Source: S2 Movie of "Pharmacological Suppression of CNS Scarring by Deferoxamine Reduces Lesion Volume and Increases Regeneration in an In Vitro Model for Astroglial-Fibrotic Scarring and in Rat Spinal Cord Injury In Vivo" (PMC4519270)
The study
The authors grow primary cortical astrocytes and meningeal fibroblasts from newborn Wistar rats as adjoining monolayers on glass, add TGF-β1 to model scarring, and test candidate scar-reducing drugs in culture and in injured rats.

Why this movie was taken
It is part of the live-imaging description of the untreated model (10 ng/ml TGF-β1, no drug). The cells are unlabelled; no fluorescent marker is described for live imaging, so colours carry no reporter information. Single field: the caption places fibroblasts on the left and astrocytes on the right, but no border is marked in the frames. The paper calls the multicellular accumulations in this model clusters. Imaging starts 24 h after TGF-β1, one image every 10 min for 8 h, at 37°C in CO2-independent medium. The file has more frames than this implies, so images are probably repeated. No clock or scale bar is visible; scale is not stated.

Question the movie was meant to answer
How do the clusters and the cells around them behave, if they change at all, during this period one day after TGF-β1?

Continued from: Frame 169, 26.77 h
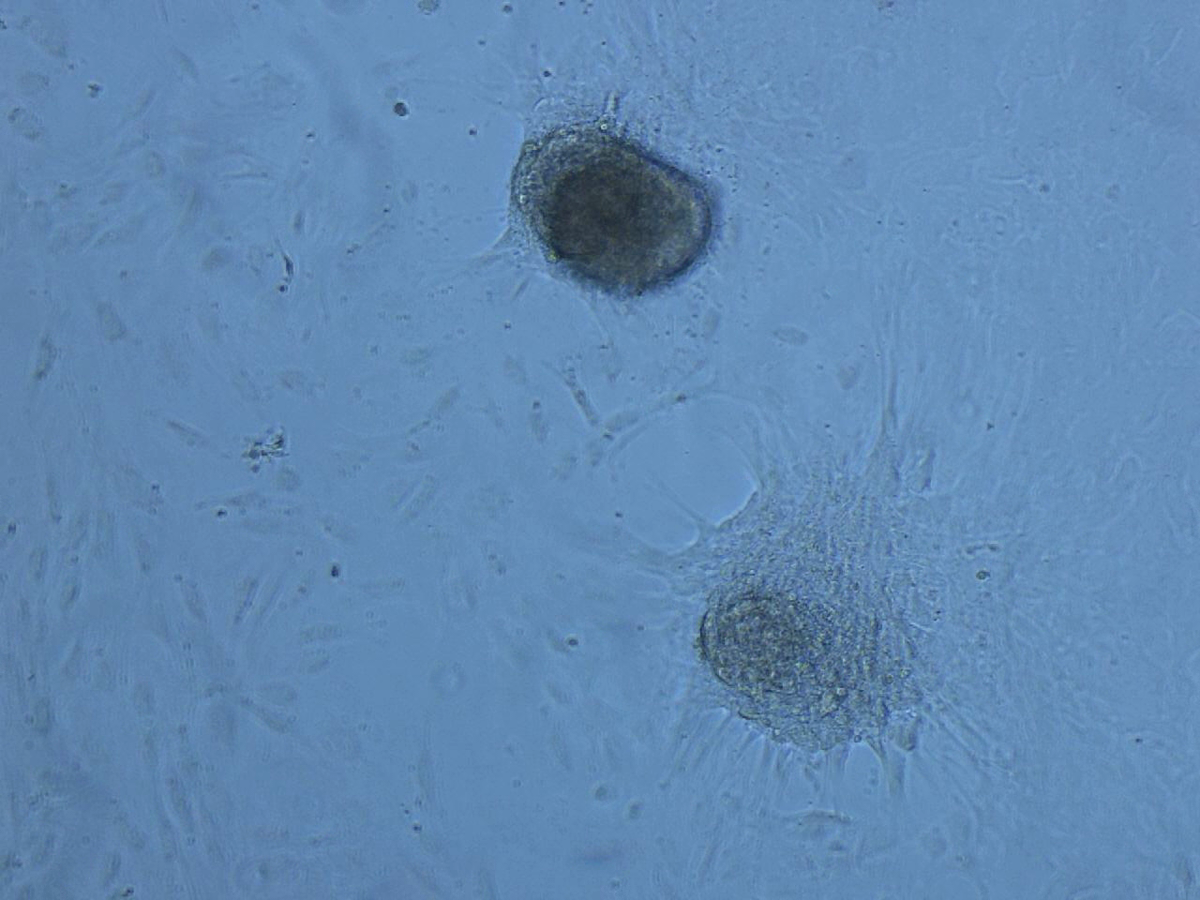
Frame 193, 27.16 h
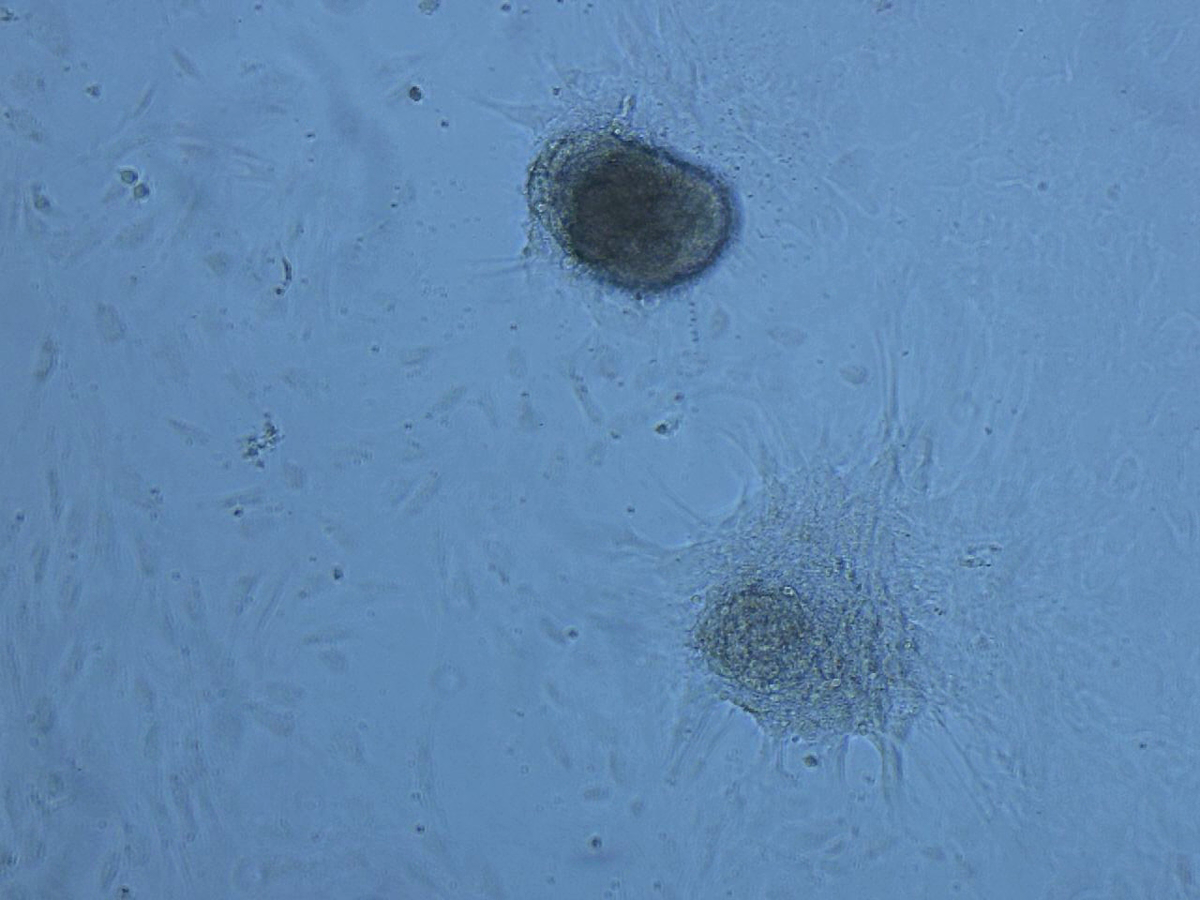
The upper cluster slips again, and this time the loaded tether visibly gives way. The wedge on its fibroblast side stays sharp through 26.83 h; by 26.90 h it has collapsed to a small knob at the cluster margin while the mass shifts toward the astrocyte side. That order supports contractile load building until an adhesion fails, although fine processes remain and the cluster creeps only slightly further afterward. Its indented upper flank deepens, so the mass bends rather than simply compacting.

The gap by the fan does not keep widening. Its taut rim loses definition from 26.90 h, as expected if tension eases or cells respread, but focus may contribute. An irregular, granular body appears on its upper rim at 27.03 h, then condenses, possibly a detaching or dying cell or debris.

The lower cluster stays anchored, its underside drawn into short arcs between processes. Among the fibroblasts, a compact cell apparent by 27.03 h becomes adjoining rounded bodies by 27.16 h, suggesting division. Neither cluster visibly recruits a cell.

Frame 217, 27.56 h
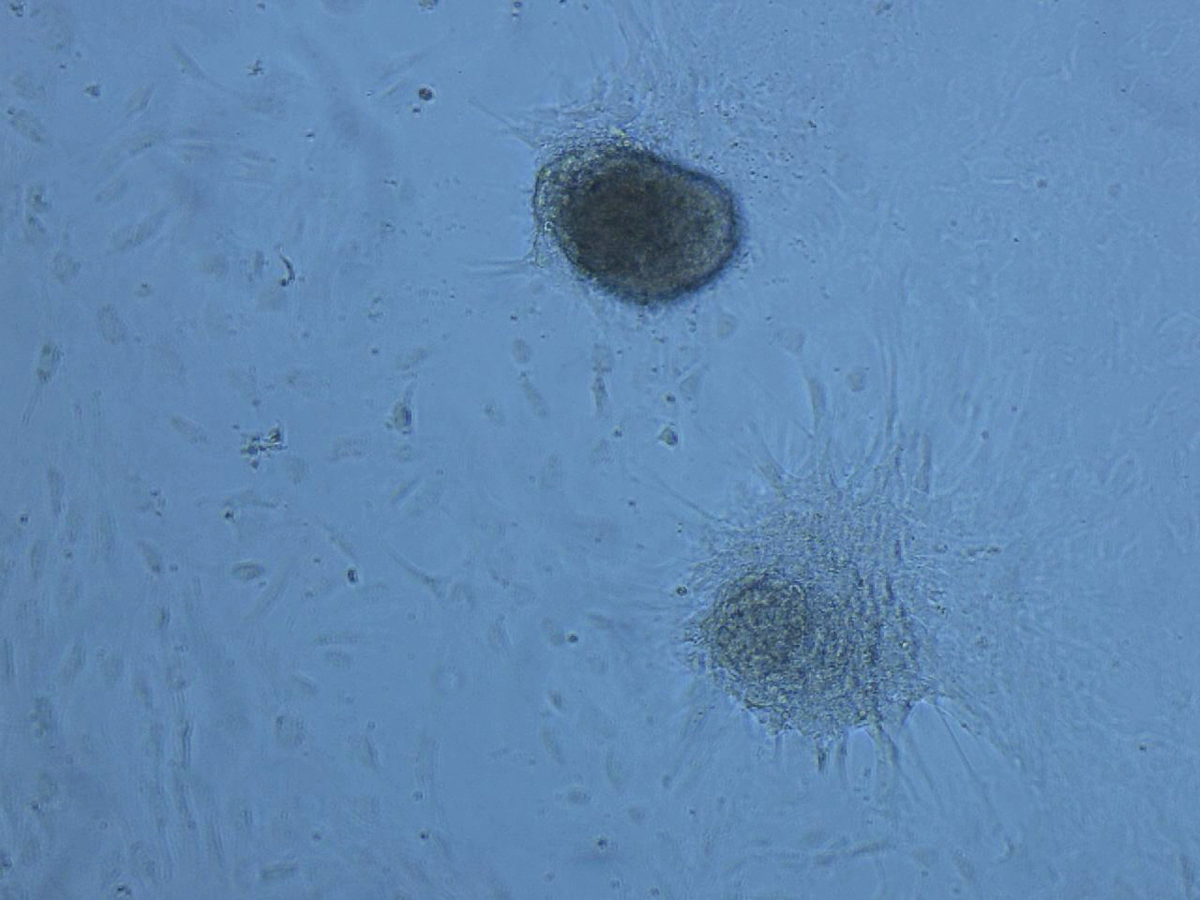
The torn layer beside the fan fails again, so the gap's pause at 27.16 h was temporary. Its older rounded rim persists through about 27.36 h, then by 27.42 h a larger arc appears beyond it, edged by elongated cells bent along the opening. By 27.56 h that arc has broken up, leaving a spindle-shaped cell on the astrocyte side, while the fan's edge has changed from concave arcs to separate, radiating processes. Rim cells probably carried the tension until their contacts failed, then recoiled toward remaining anchors, although focus could hide thin parts of the rim.

The upper cluster is almost still until the last step, then moves slightly toward the lower one as a short process on its upper margin disappears, consistent with another small slip. The lower cluster stays anchored.

Among the fibroblasts, the paired bodies lengthen and then become inconspicuous, as respreading daughters would. Another cell with a long process abruptly becomes compact at 27.56 h, probably by retracting. Neither cluster visibly recruits a cell.

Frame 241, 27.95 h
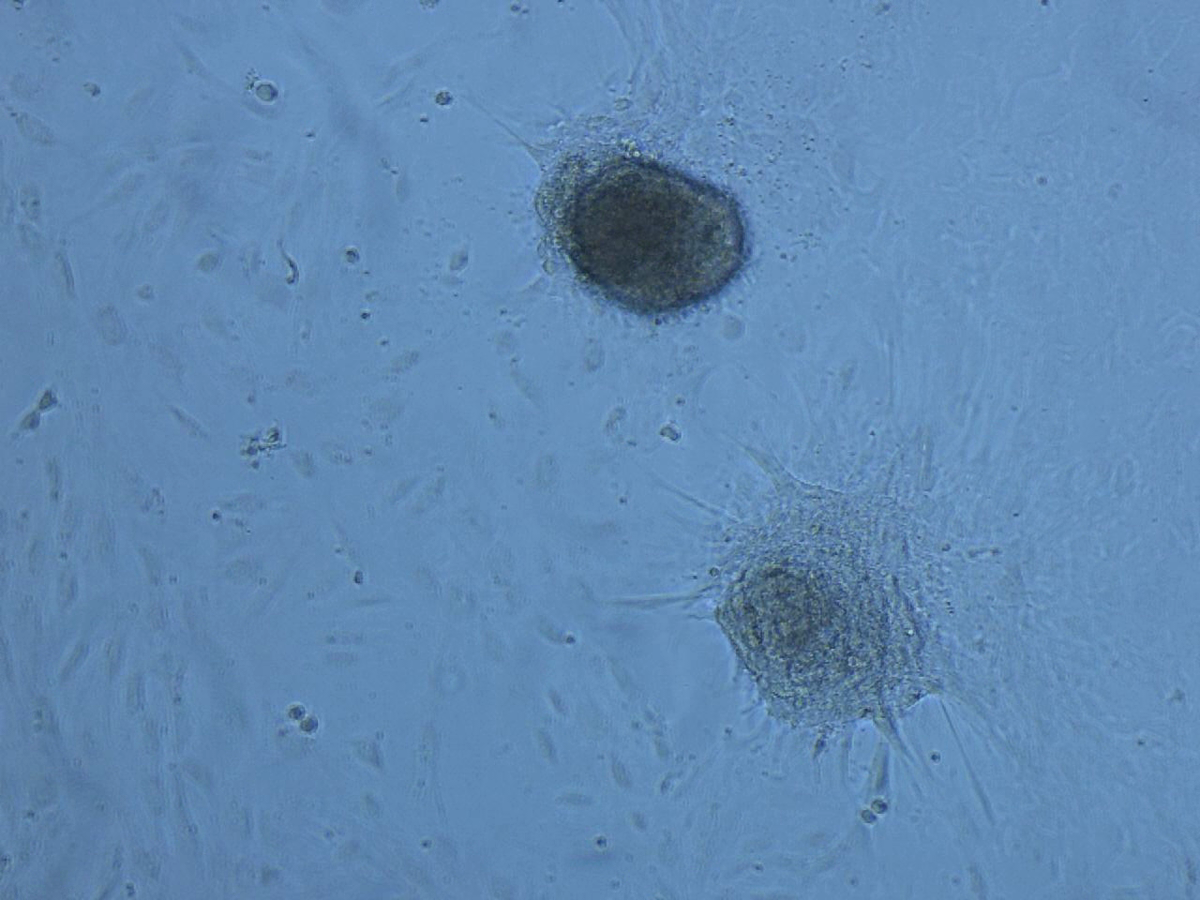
The lower cluster's firm anchorage begins to yield on its fibroblast side. Its bulk stays put through 27.88 h, then that margin draws inward in one step, changing from a rounded, ragged dome to a straighter, angular edge with taut processes trailing behind it. Actomyosin contraction probably overcame some local adhesions while those processes held. On the fan, a concave edge has re-formed between anchored cells by 27.82 h, so tension there is rebuilding after the tear. The upper cluster creeps slightly toward the lower one, and a thin tether sharpens on its upper fibroblast side.

Cells outside the clusters are probably dividing, the strongest evidence of this so far. Two fibroblast-side cells are rounded by 27.69 h and become adjoining paired bodies by 27.95 h. Beneath the lower cluster, an elongated cell appears abruptly by 27.69 h, then gives way to two round bodies; this could be division or retraction into fragments. Chromosomes are not resolved, and neither cluster visibly recruits a cell.

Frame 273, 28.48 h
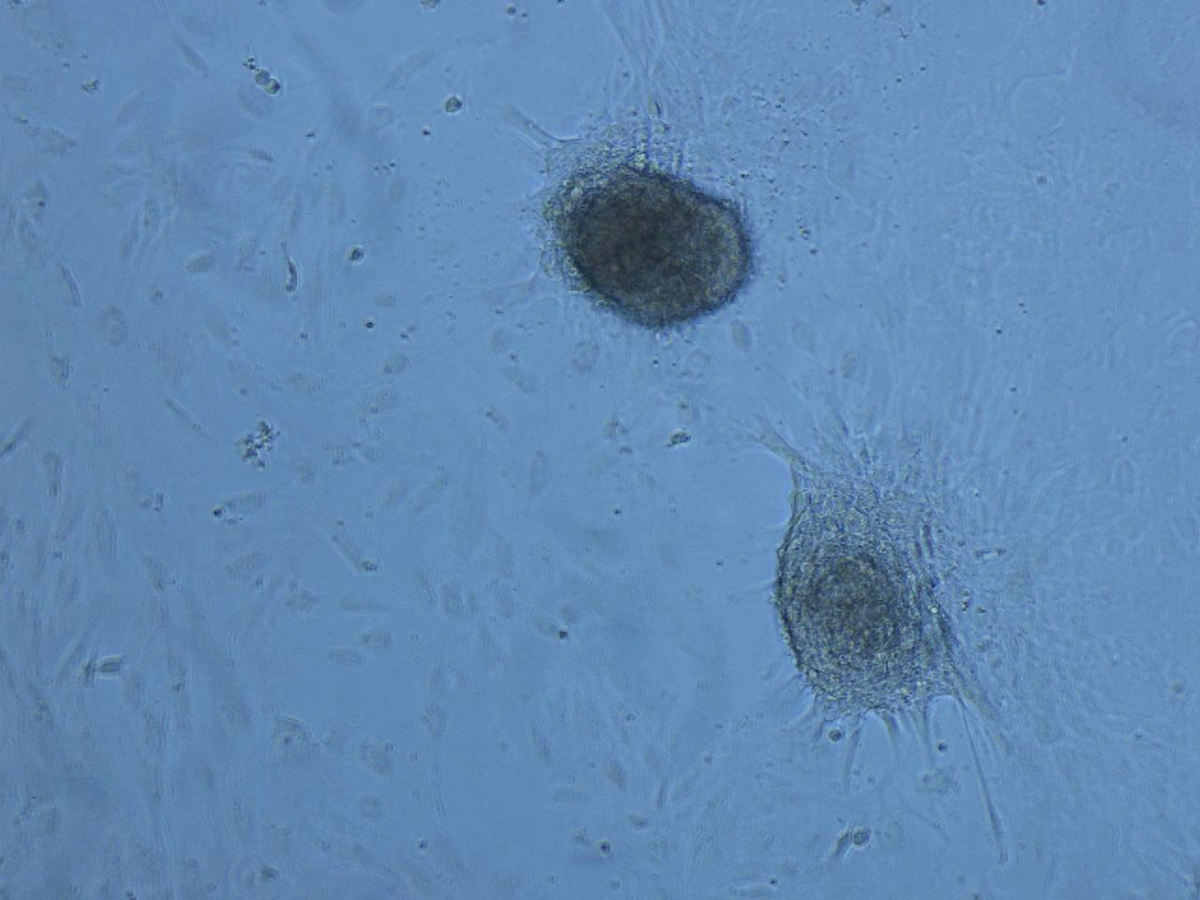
The lower cluster loses its hold on the fibroblast side and recoils toward its astrocyte-side fan. Its taut processes still stretch toward the fibroblasts at 28.03 h; by 28.13 h they are gone and that margin has jumped inward, well beyond the small shift of nearby debris. Loading followed by sudden release fits actomyosin pull overcoming adhesions to the glass. One anchor near the fan holds, and the free edge now curves concavely from it. The cluster is narrower, with folds along its astrocyte side and a dense core that darkens further by 28.48 h, so it is probably shortening and thickening as well as moving.

The upper cluster creeps slightly toward the lower one, still tethered on its fibroblast side.

The earlier paired bodies among the fibroblasts lengthen or flatten, as respreading daughters would. Another compact cell there becomes two bodies by 28.40 h, then elongates, again suggesting division. Neither cluster visibly recruits a cell.

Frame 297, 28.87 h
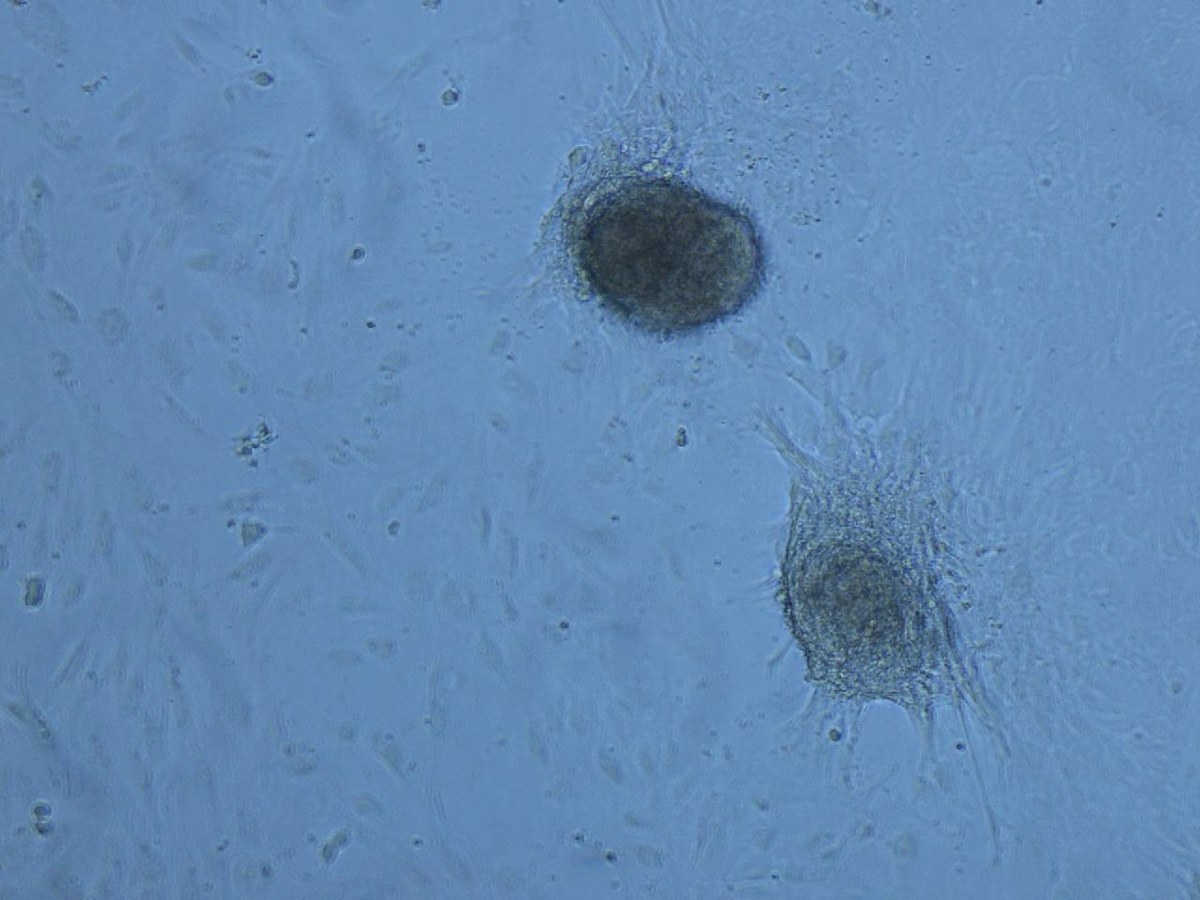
The upper cluster loses another fibroblast-side tether and slips toward the astrocyte side. The tether stays extended through 28.67 h, then by 28.74 h has shortened to a small knob at the margin as the mass shifts, and a further small shift follows by 28.87 h. This repeats the hold-then-fail sequence of 27.16 h, supporting stick-slip release of contractile load. The dense core advances more than the loose cells behind it, widening their granular fringe, and the notch in its upper flank deepens.

The lower cluster stays anchored near its fan, but its underside draws up gradually and forms a smooth arc between remaining attachments, so compaction probably continues after its recoil. Between the clusters, elongated cells become distinct at 28.87 h, probably by retracting, though focus could contribute.

Among the fibroblasts, a cell compact at 28.61 h becomes two adjoining bodies by 28.87 h, probably dividing, while another rounds up nearby. No recruitment is visible.

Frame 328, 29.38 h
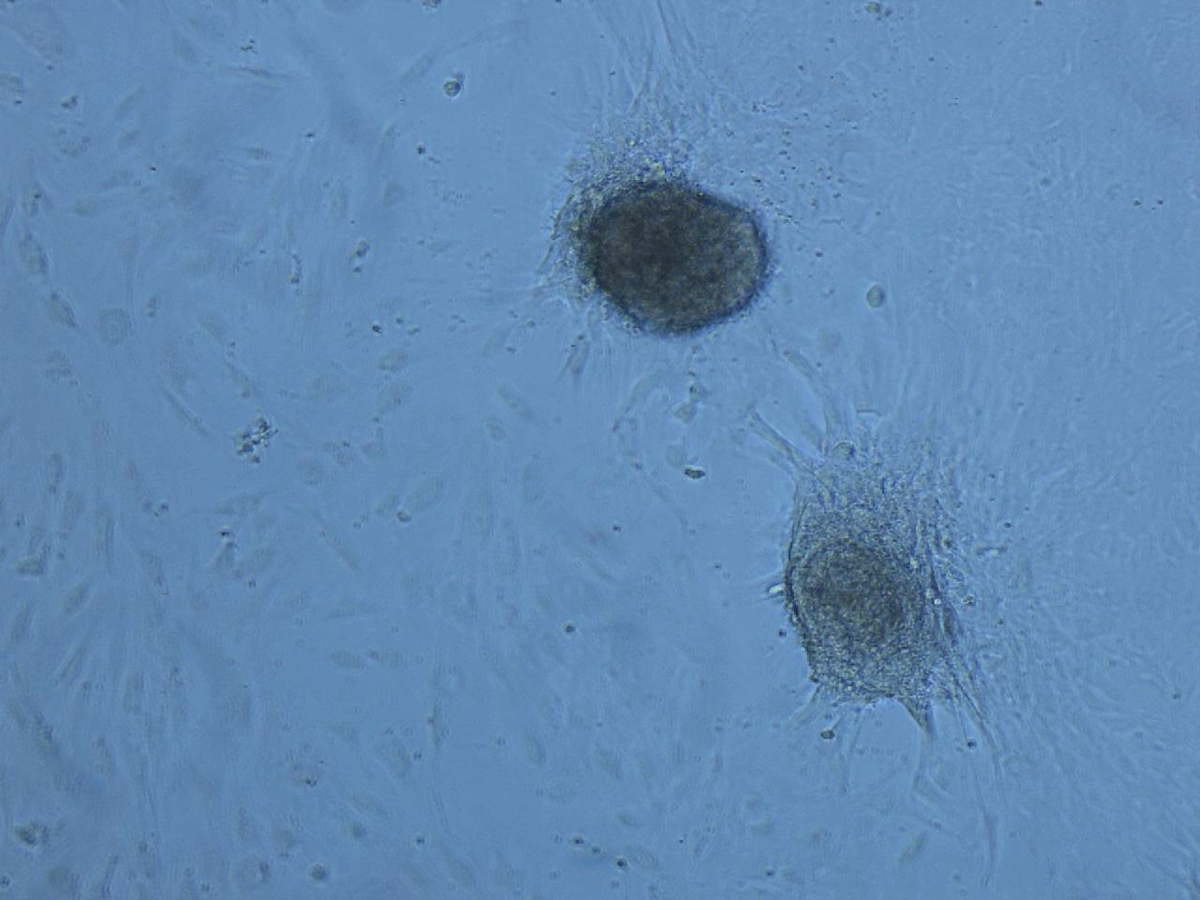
The cells between the clusters are reorganising while both masses stay nearly in place. By 29.14 h a curved row of cells becomes distinct there, and processes reaching from the lower cluster's fan stand out as longer, straighter bundles that persist to 29.38 h. Such a sudden appearance fits thin cells retracting and tension realigning them better than migration, though focus may add contrast. The bundles point toward the upper cluster, but no bridge is visible.

The lower cluster's underside arc gives way to a narrow wedge that darkens by 29.38 h, probably because load has shifted onto fewer adhesions. The upper cluster pauses after its slip, and its notch opens into a straighter flank, so that indentation was a reversible deformation.

Among the fibroblasts, a compact cell becomes two separated bodies by 29.14 h, probably daughters, while the earlier pair flattens. A rounded cell or floating body appears abruptly on the astrocyte side at 29.30 h. Neither cluster visibly recruits a cell.

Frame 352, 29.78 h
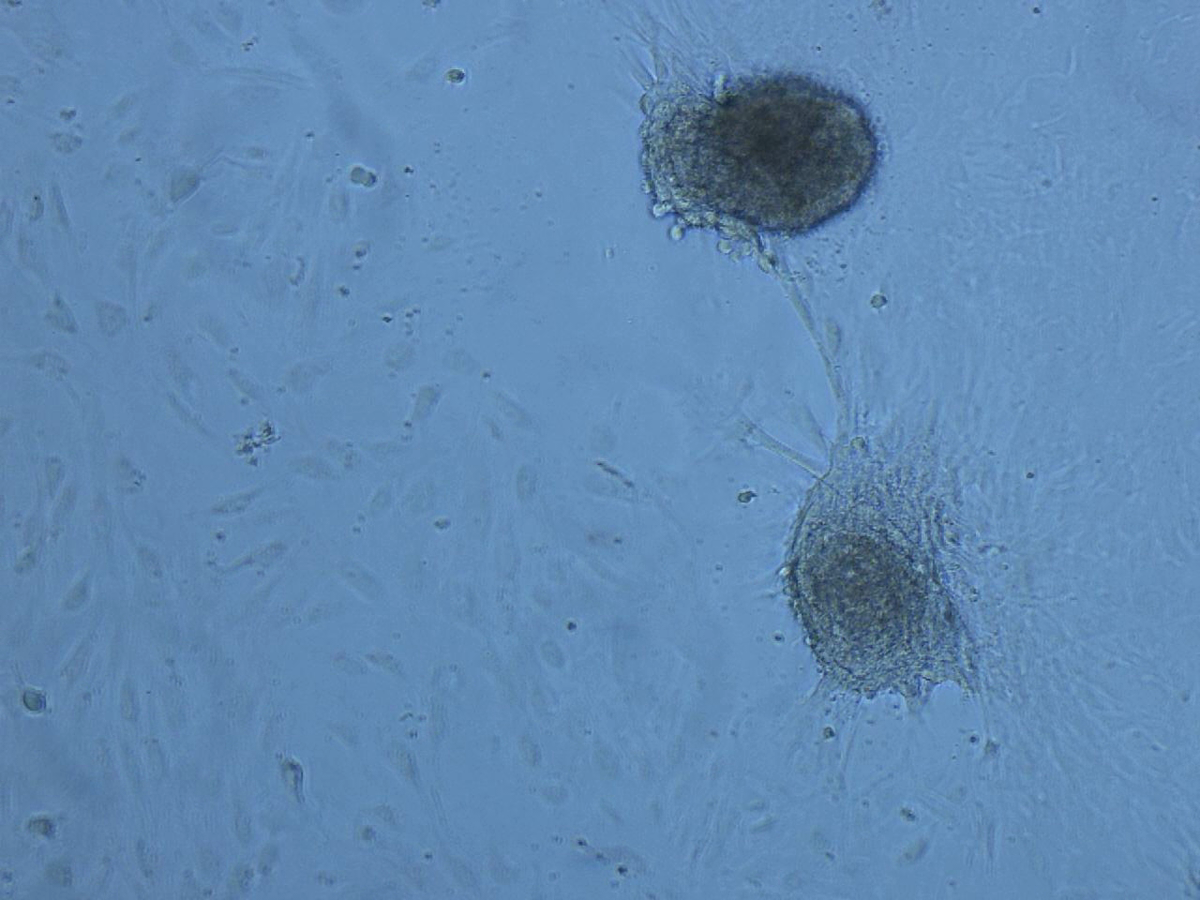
The upper cluster breaks free of most of its fibroblast-side anchorage and recoils, in the largest slip so far. It barely moves through 29.51 h. By 29.58 h it has jumped most of its own width toward the astrocyte side and away from the lower cluster, while nearby debris stays put. It then holds still, so this was again loading and sudden failure rather than crawling.

The surrounding layer probably failed with it. The curved row of cells between the clusters is gone, leaving a smooth, apparently bare area, and the cluster now trails a broad, pebbled apron edged with rounded cells. Cells from the torn layer were probably dragged in and rounded up as they lost adhesion, which would be the first likely gain of cells, though some apron may be the old fringe unfolded.

A taut, curved strand now joins the cluster to the lower one's fan, probably the surviving rim of that layer. The lower cluster stays anchored, although its dark underside wedge gives way to short, scalloped points.

